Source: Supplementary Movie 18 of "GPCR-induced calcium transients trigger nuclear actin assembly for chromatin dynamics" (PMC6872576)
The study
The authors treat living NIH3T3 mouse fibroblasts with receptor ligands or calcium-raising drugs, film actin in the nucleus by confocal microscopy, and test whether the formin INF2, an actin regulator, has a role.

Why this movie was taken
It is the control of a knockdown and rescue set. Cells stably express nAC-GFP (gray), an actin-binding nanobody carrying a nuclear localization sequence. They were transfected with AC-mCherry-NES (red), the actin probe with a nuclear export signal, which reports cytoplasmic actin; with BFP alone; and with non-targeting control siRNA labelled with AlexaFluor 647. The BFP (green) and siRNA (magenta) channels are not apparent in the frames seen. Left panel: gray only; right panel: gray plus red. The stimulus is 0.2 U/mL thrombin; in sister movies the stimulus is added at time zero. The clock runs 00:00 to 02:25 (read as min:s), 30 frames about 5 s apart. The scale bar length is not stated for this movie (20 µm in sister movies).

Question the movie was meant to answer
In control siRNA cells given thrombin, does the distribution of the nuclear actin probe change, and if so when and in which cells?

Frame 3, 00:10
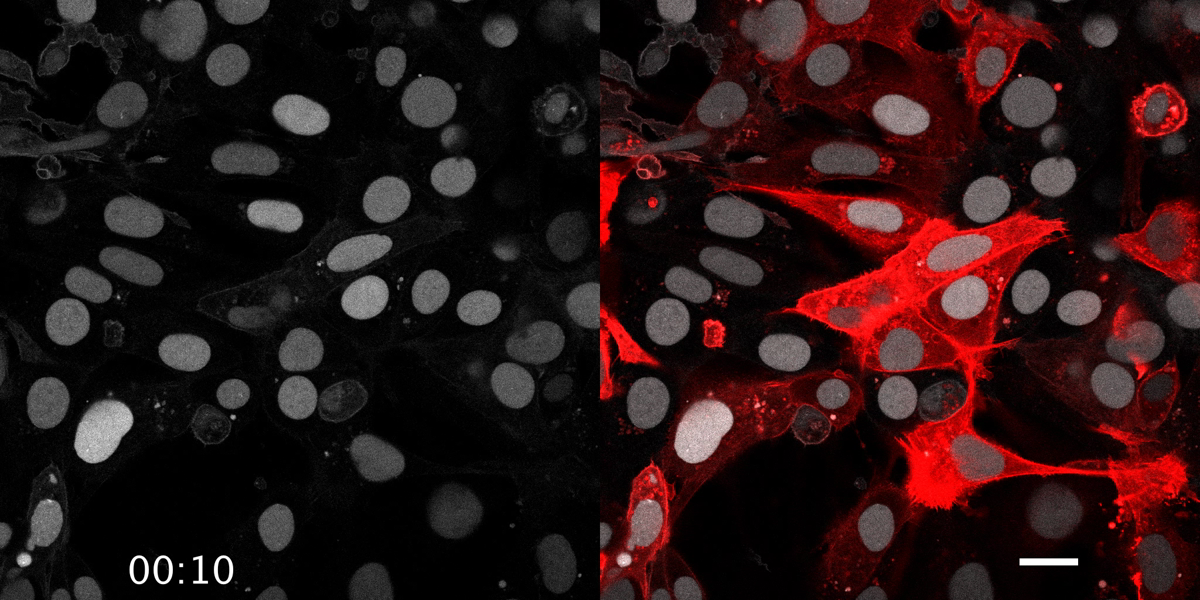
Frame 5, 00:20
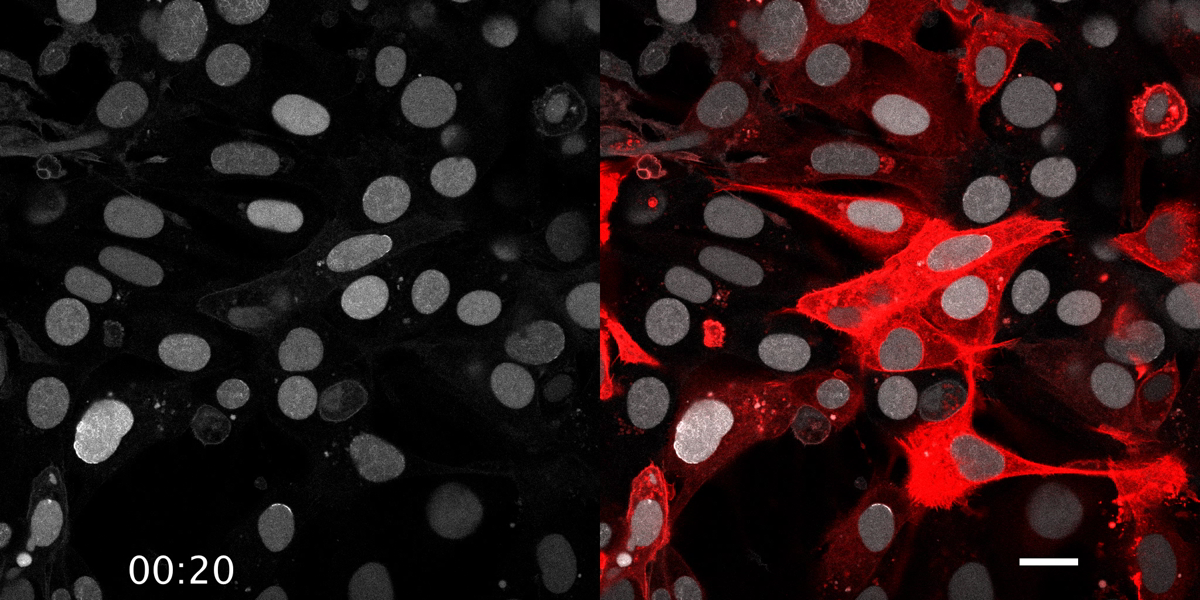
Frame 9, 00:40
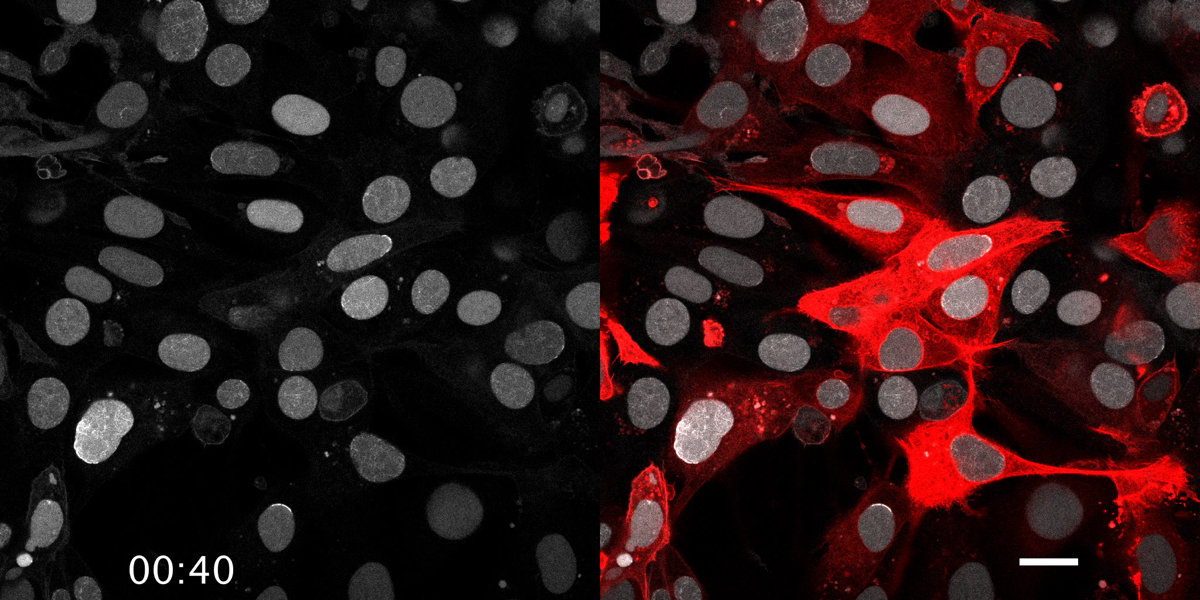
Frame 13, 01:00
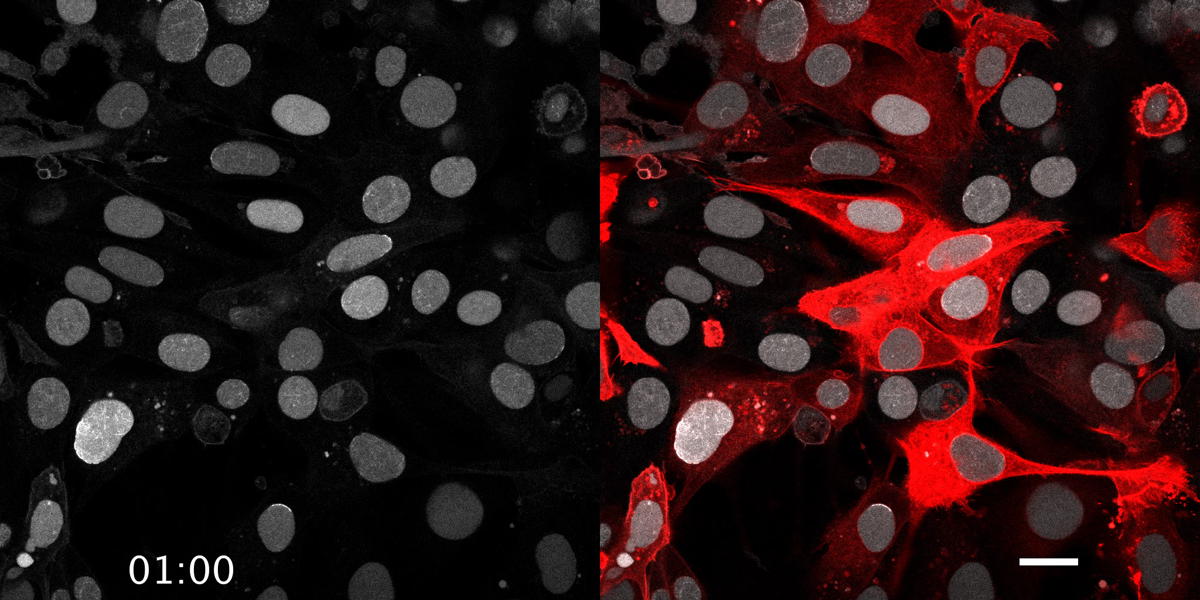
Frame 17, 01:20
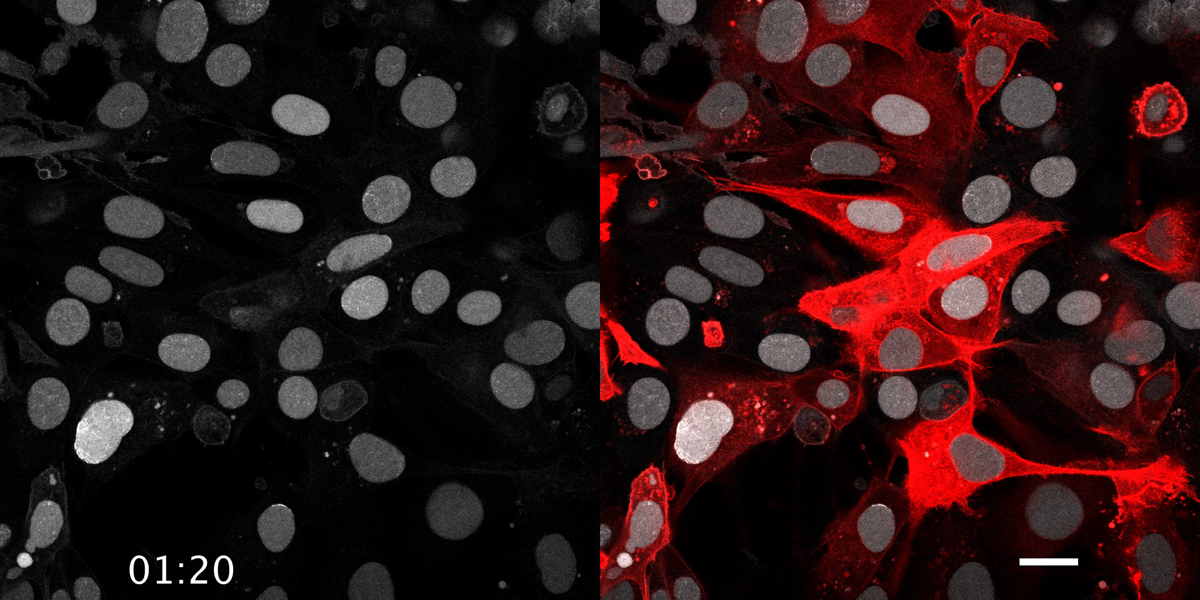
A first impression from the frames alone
Nuclear actin assembles as a cap fixed at one pole of the envelope. Seen: nAC-GFP concentrates at one end of each nucleus by 00:15, stays at that end while it strengthens and fades, and never spreads into an even ring. Inference: a diffusing calcium rise should reach the whole small nucleus within a frame, so the fixed pole suggests a local limit, such as clustered formin at the inner membrane, local calcium release from an ER or envelope domain, or a mechanically distinct part of the lamina. The cap on the elongated nucleus faces the tapered part of the cell, which hints at a link with cell polarity, but two nuclei cannot establish that.

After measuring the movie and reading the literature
Nuclear actin gathers at one nuclear pole
After thrombin, actin in one mouse fibroblast nucleus of 29, and more weakly in three others, built up for about a minute and a half on one fixed stretch of the nuclear edge, while many nuclei in the same field showed fine filaments or puncta instead.

What could not be tested comes first: this movie has no calcium, INF2 or lamin marker, no z-stack and no second stimulus, so the cause of the cap is open.

The first reader saw actin gathering at one end of two nuclei after thrombin. The pixels confirm it. In the egg-shaped nucleus a thin bright sheet forms along the top edge between 00:10 and 00:15, reaches 2.2 times the core at 00:40 and is nearly gone by 01:35-01:55; the opposite edge stays at baseline. Its centre stays within 73-82 degrees: it widens once, then shrinks in place. The core dips by 15% and recovers, but total signal is not conserved, so transfer of probe is only suggested. The elongated nucleus does the same more weakly at its narrow tip. Drift is negligible, and equal edge sharpness rules out in-plane tilt for the egg nucleus, less firmly for the elongated one.

The cap is rare. Four of 29 nuclei pass the cap threshold and only one is strong with an almost empty interior. None passes in the siINF2 movie (0/26), but none passes in the rescue (0/21) or LPA control (0/24) either, where assembly is visible. INF2 dependence of assembly fits; INF2 dependence of the cap is not shown.

The inference of a local limit is partly supported. Around the egg nucleus, cytoplasmic actin just outside the envelope is raised at peak in 12 of 12 sectors and falls back in 10. The rise correlates poorly with the cap in grey levels (r = 0.13) but moderately as fold change (r = 0.41), in a compressed merged panel. Published abstracts link such rises to calcium and INF2. This leans toward a restriction inside the nucleus, but a one-sided trigger remains possible. A link to cell polarity cannot be judged.

The source paper states that filaments start at the inner nuclear membrane, prints an uncommented arc at one tip in Fig. 1a, and for this experiment plots only percent positive cells (Fig. 3g) and one still (Supp. Fig. 2G). Its INF2 staining surrounds the rim in the cell shown, which does not favour a pre-set INF2 patch. The SUN2 paper offers a candidate for local competence but no polar cap in the passages returned. What is left as new is small: a measured, fixed, one-sided cap, clear in one nucleus. It is a real variant of known envelope-initiated assembly.

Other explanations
1. One-sided calcium release or trigger (about 18%). For: fold rise of perinuclear actin is modestly higher on the cap side (1.7-2.0 x, against 1.2-1.9 x elsewhere; r = 0.41). Against: the rise also occurs far from the cap and the cap does not move for over a minute. Calcium was not imaged here.
2. Chromatin or nucleolus leaving room only at one edge, or randomly placed filaments bunched there (about 16%). For: only 4 of 29 score as caps, 0 of 71 in the three other fields, and the sites vary (blunt end, narrow tip, flank). Against: the egg nucleus forms a continuous thin sheet with almost no interior filaments.
3. Complete shell or tilt seen in one plane (about 6%). Against, for the egg nucleus: equal edge sharpness all round and a flat opposite rim. Elongated nucleus: resting edge 2.0 px at the cap, up to 2.9 px toward the far end, so some tilt is possible. The x535, y343 nucleus has edges of 4-22 px on its left half, so its one-sidedness may be partly optical.
4. Leaked probe on cytoplasmic actin (about 5%). Against: the grey peak lies just inside the pre-stimulus edge and the thin red peak, and the core dips together with it. The red peak position may be blurred by video compression.
5. Cell polarity or contact: untested. The elongated nucleus faces the tapering end of its cell, n = 1.

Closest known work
PMC6872576 (source, opened): nearest. Same cells and stimulus, envelope-initiated assembly, and an uncommented tip arc in Fig. 1a. Left as new: a measured one-sided cap that stays in place, in 1 of 29 nuclei clearly. 
PMC11549082 (SUN2, EMBO Rep 2024; passages opened): calcium-dependent SUN2-INF2 association at the rim, INF2 there rising within 60 s. The passages returned do not describe a one-sided cap; figures not viewed. 
PMC5140269 (calcium-mediated actin reset; abstract only): INF2-driven actin at the ER. 
PMC12868199 (ERM proteins and perinuclear actin rim; abstract only): calcium/INF2 rim at the nuclear envelope. 
PMC9377710 (F-actin versus lamin A in Xenopus extract nuclei; abstract only): F-actin at the inner envelope and unequal membrane composition of two lobes; different system and time scale.

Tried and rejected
A first fixed-mask rim measure gave false positives from nuclei that shifted or refocused (peak frames 22-29); replaced by a radial-maximum detector normalised to core and to start and end frames. The top score in Movie 15 (0.35) peaks at frame 1, so it is not a response. First edge-sharpness script returned blanks because of a coding error; redone in a check. Red saturates around the elongated nucleus, so the inside/outside comparison rests on the egg nucleus alone. An apparent bulge at the cap (radius 22.8 to 24.4 px) was not counted, because a brighter edge moves the threshold outward. Cap angle against cell axis was not scored: too few caps. The earlier wording that the perinuclear rise was all round and almost uncorrelated with the cap was narrowed after including the fold-change correlation (0.41) and the two sectors that did not reverse.

